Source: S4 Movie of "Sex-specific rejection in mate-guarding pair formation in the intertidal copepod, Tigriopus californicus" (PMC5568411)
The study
In this genus an adult male can clasp another individual with his first antennae and swim with it before mating. The authors put a "target" animal (female or male; adult or juvenile; living or freeze-killed; virgin or mated) into the well of a "capturer" male, film them for 10 min, and measure how often he attempts to guard and how long each capture lasts.

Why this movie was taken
It is an example of a test with two living adult males, one as capturer and one as target. Both are small dark bodies in one well of a 48-well plate (400 µL artificial seawater, about 23 °C), lit from below by an LED pad and filmed from above at 30 frames per second. There is no fluorescence or marker, and no label shows which male is which. It replays the event of S3 Movie at half speed, so many frames repeat. No clock or scale bar is visible.

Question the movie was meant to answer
How do two adult males behave towards each other, in movement and in any contact, when placed together?

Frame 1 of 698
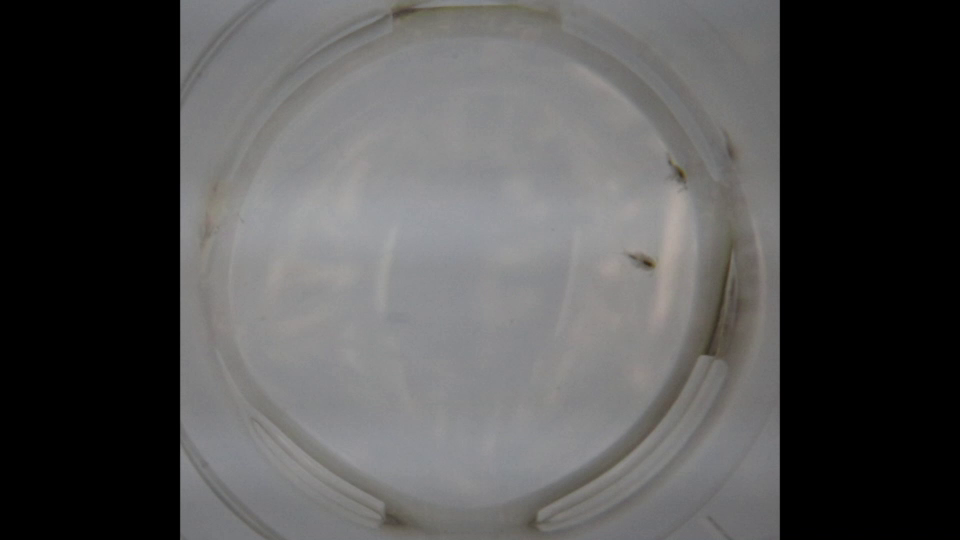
Two adult male *Tigriopus californicus* share this well, and at the start they are separate and free, about three body lengths apart on the same side, one close to the wall and the other further into open water. Each is a single tapered body, so neither is holding the other. The broad end, presumably the head and thorax, points toward the wall in both, with the narrow abdomen trailing; one still image cannot tell whether they are swimming or resting.

Copepods of this kind swim with their thoracic legs, often in short bursts. From other work, the male's first antennae are hinged grasping organs with which he clasps a partner, usually a juvenile female, and carries her until she matures and can mate. Females mate only once, so holding one early secures paternity. Recognition in *Tigriopus* is thought to rely largely on contact with surface molecules on the partner's cuticle, so a male may have to touch or seize another animal before he can assess it.

The test asks what a male does when the only available target is another male, who gives him no mating opportunity and can swim and resist. Nothing here identifies capturer or target, so any roles must come from behaviour.

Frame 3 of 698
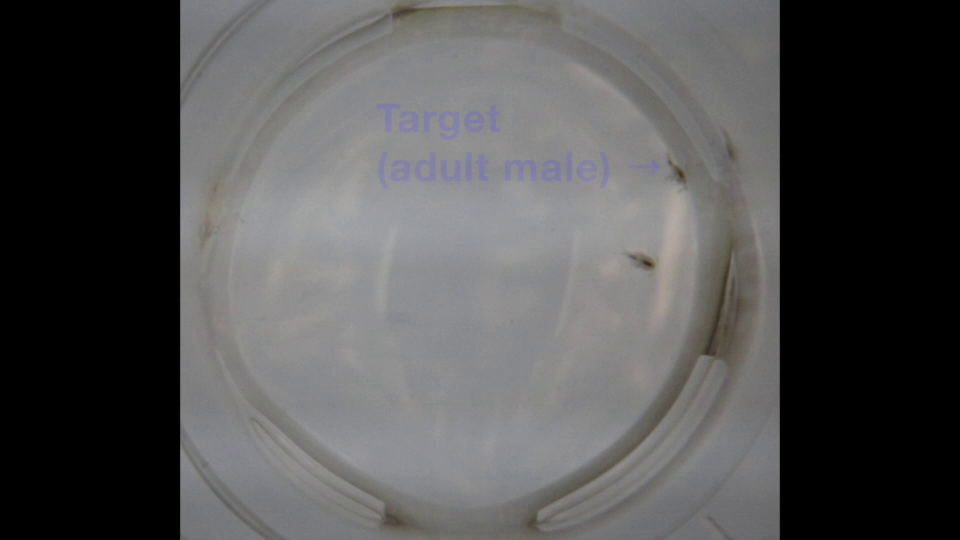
Neither male has visibly moved. Both keep the same position and heading, still separate. The interval is only two frames of a half-speed replay with repeated images, and the picture may be held while the caption appears, so this stillness does not show that they are resting or unaware of each other.

What is new is the authors' caption, which identifies the male beside the wall as the target. That corrects my earlier note that roles would have to come from behaviour: by elimination, the male in more open water is the capturer.

The assignment describes the experimental design, not a difference in ability. Both are adult males, so each presumably has the grasping first antennae, and the target could in principle clasp as well as be clasped. Any approach or seizure can now be attributed to a particular male, as long as the two can be followed without being confused.

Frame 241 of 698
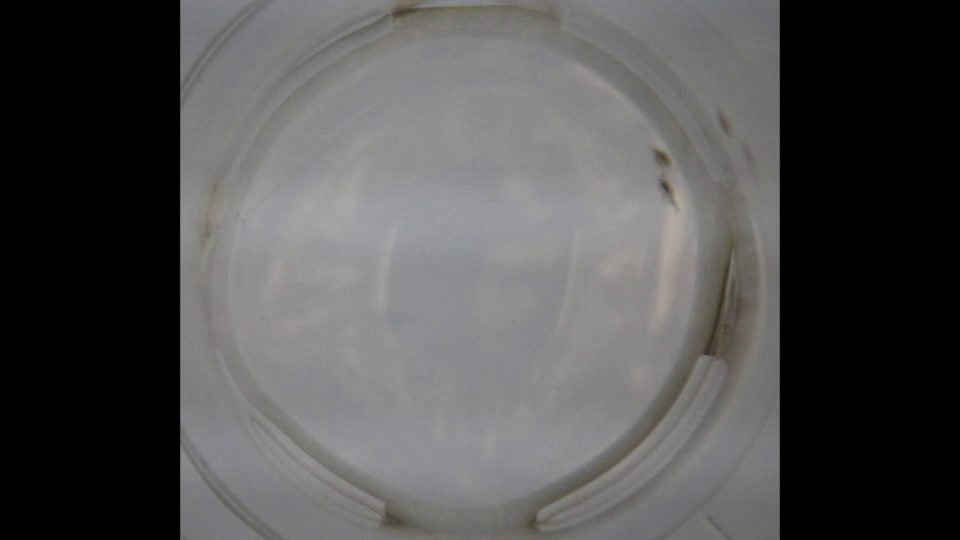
The capturer closes on the target in steps and brings his front end to the target's body, probably the first contact. A second caption names him directly, which confirms the roles, and both males can be followed without a break once the picture is released from its opening hold. He turns toward the wall, makes one fast hop that leaves him about one and a half body lengths from the target with his head toward him, pauses there for about a quarter of a second, then advances in two shorter moves until the two bodies touch. The whole approach takes about 1.1 s of real time, if the replay runs at 30 frames per second. He travels more than two body lengths; the target only swivels in place, so the capturer does the closing.

The head-on pause and the stepwise advance look like a directed approach rather than a chance meeting, although water movement, vision or luck could each have brought him there. Within about 0.03 s of the touch the target swings his body round, which suggests that he felt it. The males then stay almost still, a small fraction of a body length apart, with fine appendages apparently bridging the gap. This is touching range, where cuticle cues could be read, but neither male is yet being carried.

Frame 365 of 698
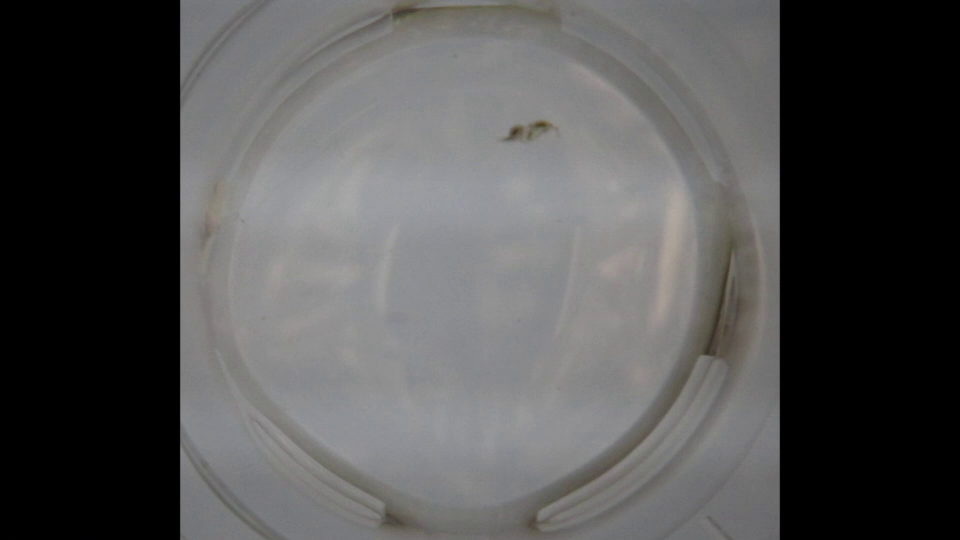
The capturer has probably clasped the target, because the two males shoot away from the wall one behind the other and stay linked from then on. The burst carries both more than three body lengths in about 0.13 s of real time. The target appears to lead and the capturer to trail, although the males overlap for one frame as it starts. The gap between them never exceeds about a third of a body length afterward, while they drift to about four body lengths from the wall site, roll, and swing from one slant to another. Such staying together through rolls and pivots fits a mechanical grip better than chance proximity. The closing of the antennae is not resolved.

The rear male's abdomen trails free and his front end meets the other male. Just after the burst, and again while both bodies are arched, that other male tapers toward the join with his bulk and fine appendages at the far end. This fits a head-to-tail hold on the target's hind body, and in the study's male-to-female clip the capturer also first catches the caudal part. In the latest frames the leading body is foreshortened, so a front-to-front hold is not excluded.

If this is a clasp, being male does not prevent seizure; the capturer may seize first and assess cuticle cues during contact. The target's lead in the burst suggests escape swimming with the capturer in tow, but either male's legs could drive it.

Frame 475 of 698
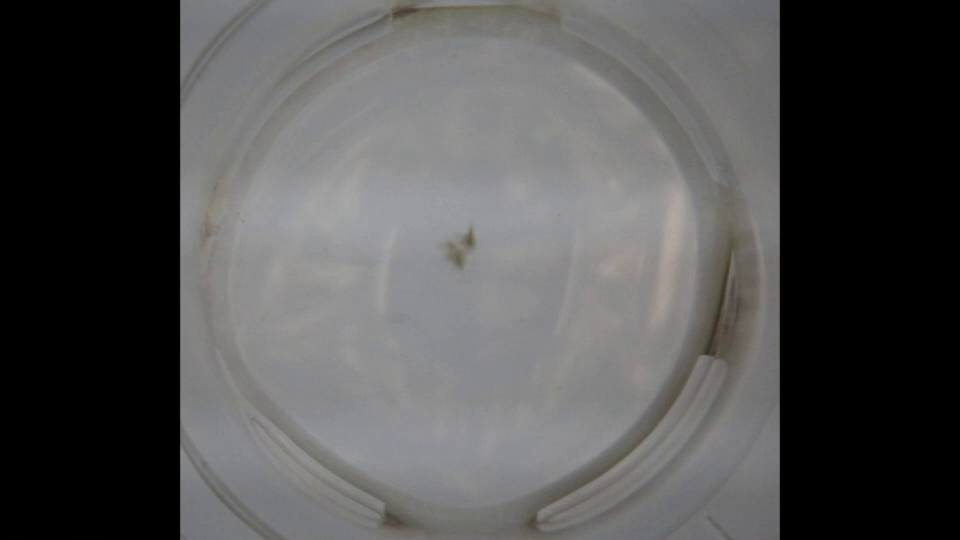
The two males fold from end-to-end into an overlapping pair, then dart as a unit, which strengthens the case for a clasp. The fold takes only about 0.1 s of real time and leaves one male arched over the other with his abdomen free. They then hold almost still for nearly a second. In the study's male-to-female clip, the authors describe the capturer catching the caudal part and then crawling forward along the back. This fold could be a similar advance along the target, but it could equally be the target doubling back against the grip.

The quiet spell ends when the pair jumps about two body lengths to the wall, lies there briefly side by side, then shoots about five body lengths to mid-well along a curving path in about 0.1 s. Both bodies blur into parallel streaks without drawing apart, then slow abruptly and swivel. Two free males could hardly match such a turn, though a very close chase is not excluded.

Both bursts were probably driven by the swimming legs. Assuming a well about 11 mm across, the faster one averaged roughly 40 mm per second, within the 68 mm per second peak reported for ordinary hopping in this species (PMC13725759), so speed alone does not show an escape. The target may be trying to break free while the capturer hangs on, or both may be swimming. The grasping antennae remain unresolved and the bodies have overlapped, so who holds whom is no longer certain, but no lasting release is visible here.

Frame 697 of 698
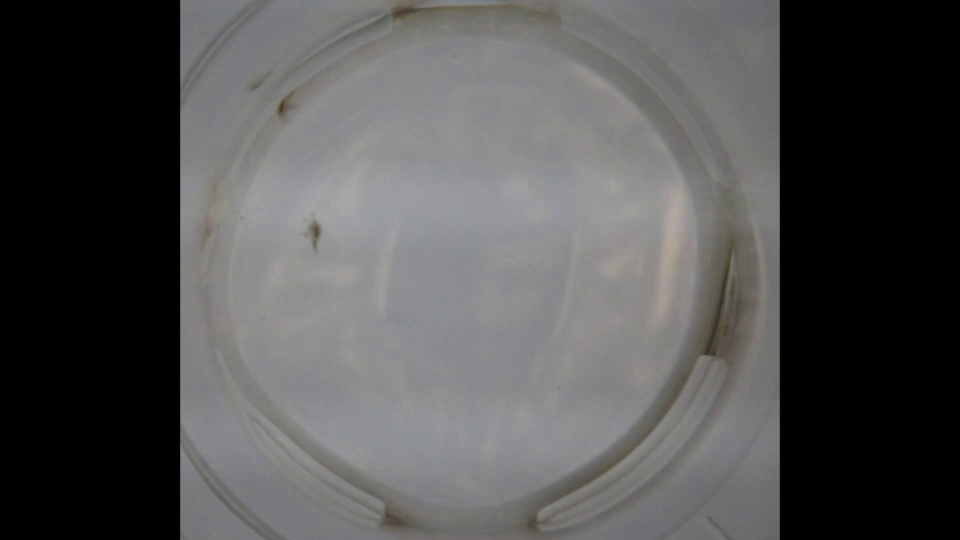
The two males stay together through repeated bursts and then part, so the contact ends without settling into lasting guarding. After the joint dart they travel about another ten body lengths in half a second, partly as parallel streaks. They then rest overlapped for about 1.3 s with one abdomen raised, tumble against the wall, and dart along it side by side. The parting follows that last dart. One male moves ahead, the other draws level, and within about 0.1 s one shoots off, opening a gap of nearly two body lengths. This comes about 3 s of real time after the joint dart and about 7 s after the capturer first touched the target.

The male left behind then hardly moves, with fine appendages, probably including the first antennae, spread around his front end. The other hops along the wall to nearly five body lengths away and arches his body there. For the 0.7 s that remain neither returns to the other. From other work, a male *Tigriopus* holds an immature female until she matures (PMC3298550), far longer than this.

The capturer may have let go after contact cues identified an unsuitable partner, or the target may have kicked free with his swimming legs. The bursts and tumbling before the parting fit a struggle, but do not show which male ended it. The bodies have overlapped too often to tell the males apart. The sequence fits brief seizure followed by failure or rejection.

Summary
In *Tigriopus*, an adult male clasps a potential partner with hinged first antennae and probably judges its suitability partly from surface cues felt on contact. Here two adult males began free and separate; captions name the target and the capturer. The opening is a held image until about frame 157, so their early stillness was not resting. Times below are real time from then, assuming 30 frames per second at half speed. The capturer turned, hopped, paused with his head toward the target, and advanced in steps to first contact near frame 229 to 231 (about 1.2 s), while the target only swivelled. Near frames 243 to 249 (about 1.5 s) both shot from the wall, the target apparently leading and the capturer linked behind, probably the seizure. The pair drifted and rolled joined end to end, folded into an overlapping pair at about frame 387 (3.8 s), and stayed nearly still until frame 447. They then darted together to the wall and across the well (frames 449 to 475) and again to about frame 503. They rested overlapped, tumbled against the wall, darted along it, and parted at about frames 649 to 655 (8.2 to 8.3 s). The association lasted about 7 s from first contact, matching the authors' caption for the same event at actual speed. The last 0.7 s show no renewed pursuit.

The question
The movie answers this largely for one pair. An adult male can approach another directly, make what looks like a clasp, travel with him as a unit and separate within seconds. Frames 163 to 231 show the capturer doing the closing, frames 243 to 647 the sustained joining and shared bursts, and frames 647 to 655 the parting. The target was clearly not being carried before the burst near frame 243. The grasping antennae are not resolved during the hold and identities are lost once the bodies overlap, so the capturer as holder is likely rather than shown. Release by the holder and escape by the held male cannot be distinguished. In the study's male-to-female clip the pair was still together when it ended, about 11 s after the capture, but two single pairs cannot show how often males seize males or whether they hold them more briefly.

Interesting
1. The capturer paused about one and a half body lengths away with his head toward the target, then closed in short steps (frames 197 to 231). He may sense the target's water movements before touching, or he may simply have been moving along the wall. Confidence in the stepwise path is high, and in its cause low. Comparing approach paths toward living and freeze-killed males, which make no water movements, would test it.

2. After the joint burst the pair lay end to end, then folded into an overlapping hold in about 0.1 s (frames 249 to 391). The rear male's front end seems to meet the tapering hind body of the other, which would match the caudal catch and forward crawl in the male-to-female clip, so males may first seize another male much as they seize a female. A front-to-front grapple is not excluded in the latest end-to-end frames. Confidence is moderate to low. High-magnification, high-speed side views would show which body parts are gripped.

3. Shared bursts alternated with quiet spells of about 1 s (frames 391 to 447 and 505 to 585) before the parting. This may be intermittent struggle by the held male, or ordinary hop-and-rest swimming by two joined animals. I am sure of the alternation, but not of the cause. Tracking leg strokes in each individually marked male, and comparing living with freeze-killed targets, would separate these explanations.

